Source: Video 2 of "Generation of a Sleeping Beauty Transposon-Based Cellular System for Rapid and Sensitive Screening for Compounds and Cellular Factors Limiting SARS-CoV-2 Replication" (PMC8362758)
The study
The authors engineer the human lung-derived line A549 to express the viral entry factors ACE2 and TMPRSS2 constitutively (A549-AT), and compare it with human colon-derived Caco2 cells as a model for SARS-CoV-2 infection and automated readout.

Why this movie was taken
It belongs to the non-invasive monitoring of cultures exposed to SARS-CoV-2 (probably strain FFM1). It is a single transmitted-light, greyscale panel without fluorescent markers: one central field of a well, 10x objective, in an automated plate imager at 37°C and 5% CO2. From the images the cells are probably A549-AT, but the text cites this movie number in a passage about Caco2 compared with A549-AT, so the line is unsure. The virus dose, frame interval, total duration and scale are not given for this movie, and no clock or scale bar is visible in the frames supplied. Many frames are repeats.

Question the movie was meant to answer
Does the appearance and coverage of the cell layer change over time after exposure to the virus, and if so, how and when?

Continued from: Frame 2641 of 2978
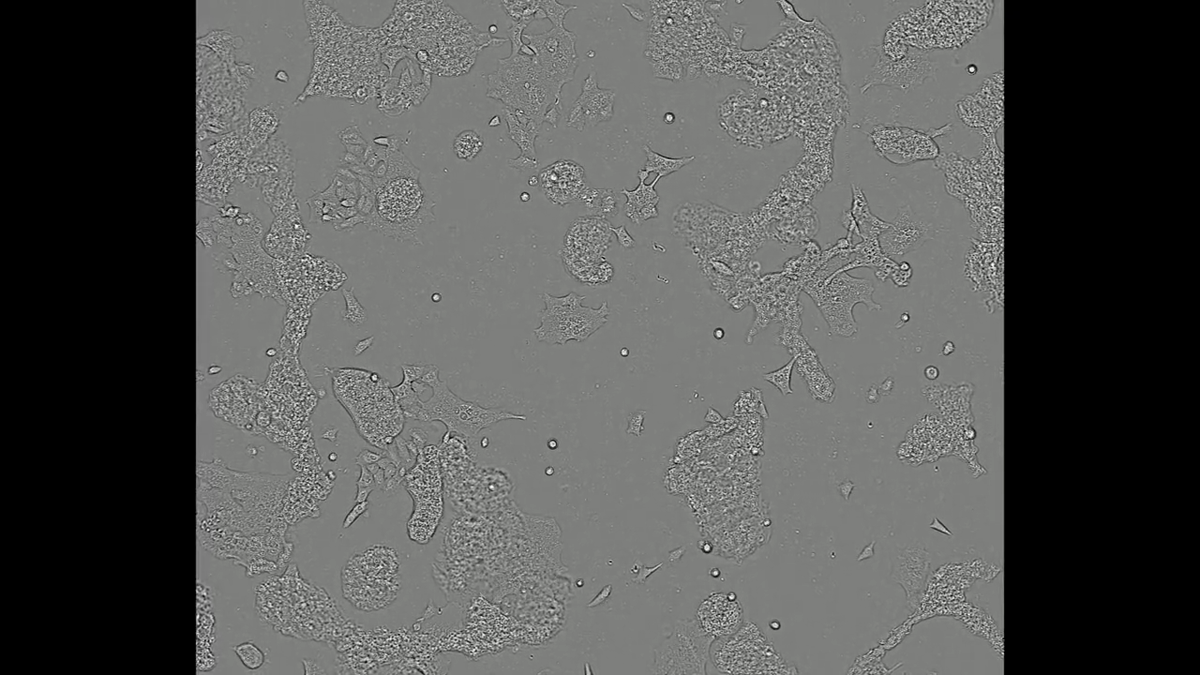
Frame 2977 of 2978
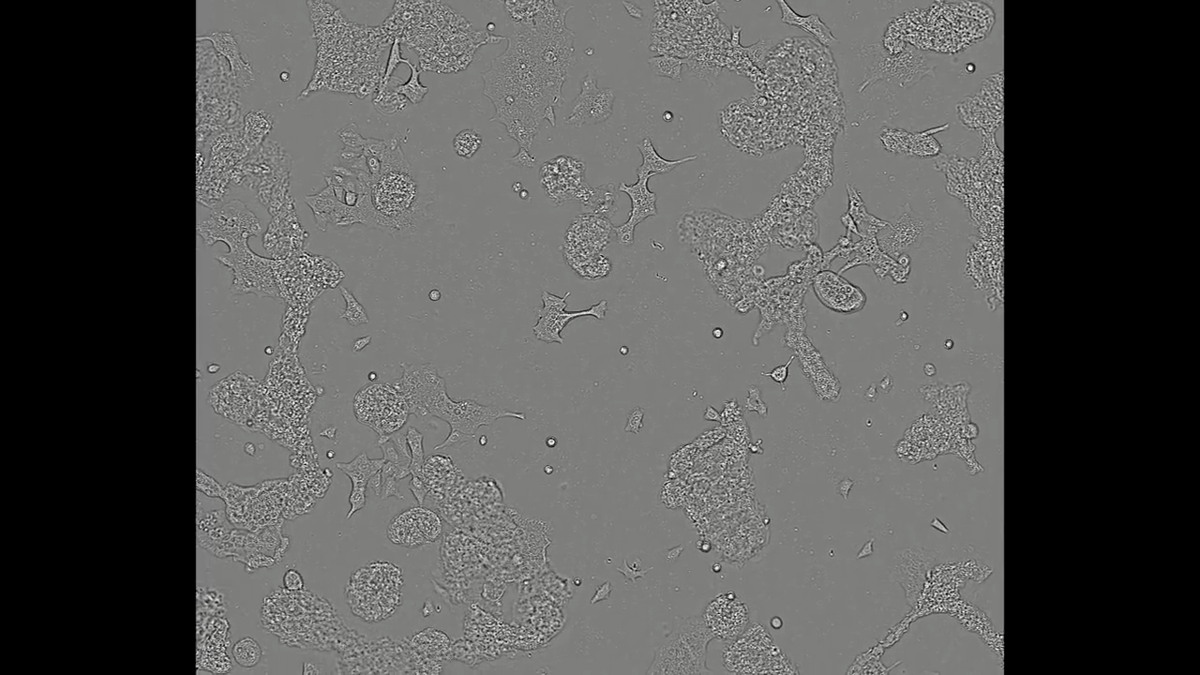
The late syncytia are completing the contract-and-fail cycle, and two left of centre show its end most clearly. The two blunt lobes lose their elongated anchorage and quickly become spheres. The upper one soon loses its sharp rim. The lower one briefly raises a clear crescent beside its granular contents, then becomes a dimmer oval. This is probably membrane ballooning away from the cytoplasm and then rupturing, stronger evidence of death than fading alone, though not proof.

New contraction continues. The scalloped syncytium in the central gap, flat for so long, slowly retracts into a branched star, so its collapse was delayed rather than avoided. The flat lower-left sheet tightens midway, and a flat area right of centre becomes a sharp oval only at the end.

The top-centre sheet remains flat, now with few internal outlines, supporting recent fusion. Scattered separate cells survive without refilling the bare substrate, so lost coverage does not recover by the end.

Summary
A confluent epithelial sheet, probably A549-AT, seems to be destroyed mainly by cell fusion. Spike displayed on infected cells probably binds ACE2 on neighbours and, after TMPRSS2 cleavage, joins their membranes; the movie shows the result, not these molecules. No clock is visible, so times are frame numbers.

Through frame 523 the layer stays intact and cells keep dividing. From about frame 541, flat cells lose their outlines in several separate patches at once, which widen and merge by frame 895. One patch rounds into a large sphere by about frame 945, and its sharp rim then frays. From about frame 1066, fused areas contract into taut bands, probably through actomyosin tension, and expose substrate. The left side follows by frame 1429, when large masses begin to soften, probably as membranes fail.

Unfused islands persist and some cells divide, but by frame 1753 many islands are apparently fusing too, and they contract from about frame 1821. Fusion, contraction and failure then overlap until frame 2977, when faded fused masses, a few flat patches and scattered separate cells remain, with no recovery of coverage.

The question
Yes, appearance and coverage both change, in that order. Frame 1 shows a confluent layer. Fused, granular patches are clear by frame 895 and widespread at frame 997, while coverage is still nearly complete. Smooth, apparently bare substrate then occupies about 4% of the field at frame 1285, 9% at 1429 and 23% at 1861. It reaches 31% by 1933, the steepest rise, and about half at frame 2977.

The movie answers the descriptive question clearly but the causal one only partly. Without an uninfected control or viral marker, damage cannot be assigned to the virus with certainty, and without a frame interval, hours post-infection are unknown. It does not label the cell line either. The paper's Video 1 shows the same flat fusion and contracting bands, starting at an earlier frame number, whereas Video 3 shows a different layer that fills with vacuoles or blisters and opens only late. This movie and Video 1 therefore probably share a line.

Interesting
First, fusion and collapse are separate steps. Several flat areas turn coarsely grainy 50 to 100 frames before their edges move, and one small syncytium stayed flat from about frame 2275 to 2641 before retracting slowly. Infection stage may set readiness, with anchorage and tension setting the delay; I am fairly sure of the delay, unsure of its cause. Imaging labelled actin and focal adhesions, with myosin inhibition or laser cutting of bridges, would test this.

Second, some islands resist fusion long after their neighbours have collapsed, and cells there still divide. They may have low ACE2 or TMPRSS2, be protected by interferon, or simply be infected late. The late fusion is likely, the reason open. Staining for both proteins and viral nucleocapsid, plus JAK inhibition, would separate these.

Third, softening seems to spread through continuous cytoplasm. The left band fades from its upper end to its lowest lobe within about 30 frames (1756 to 1786), and an arm cut off when a bridge snapped faded about 25 frames after the hub it had left (1901 and 1926). Nuclei sharing one cytoplasm may share one death: in other work, syncytia made by spike and ACE2 form membrane bubbles and die lytically through caspase-9 and GSDME [PMC8384103]. I hold this tentatively, since infection stage could give the same order, and one body with a frayed rim later regained a sharp one. A membrane-impermeant DNA dye and a caspase reporter, with bridges cut before softening, would test it.

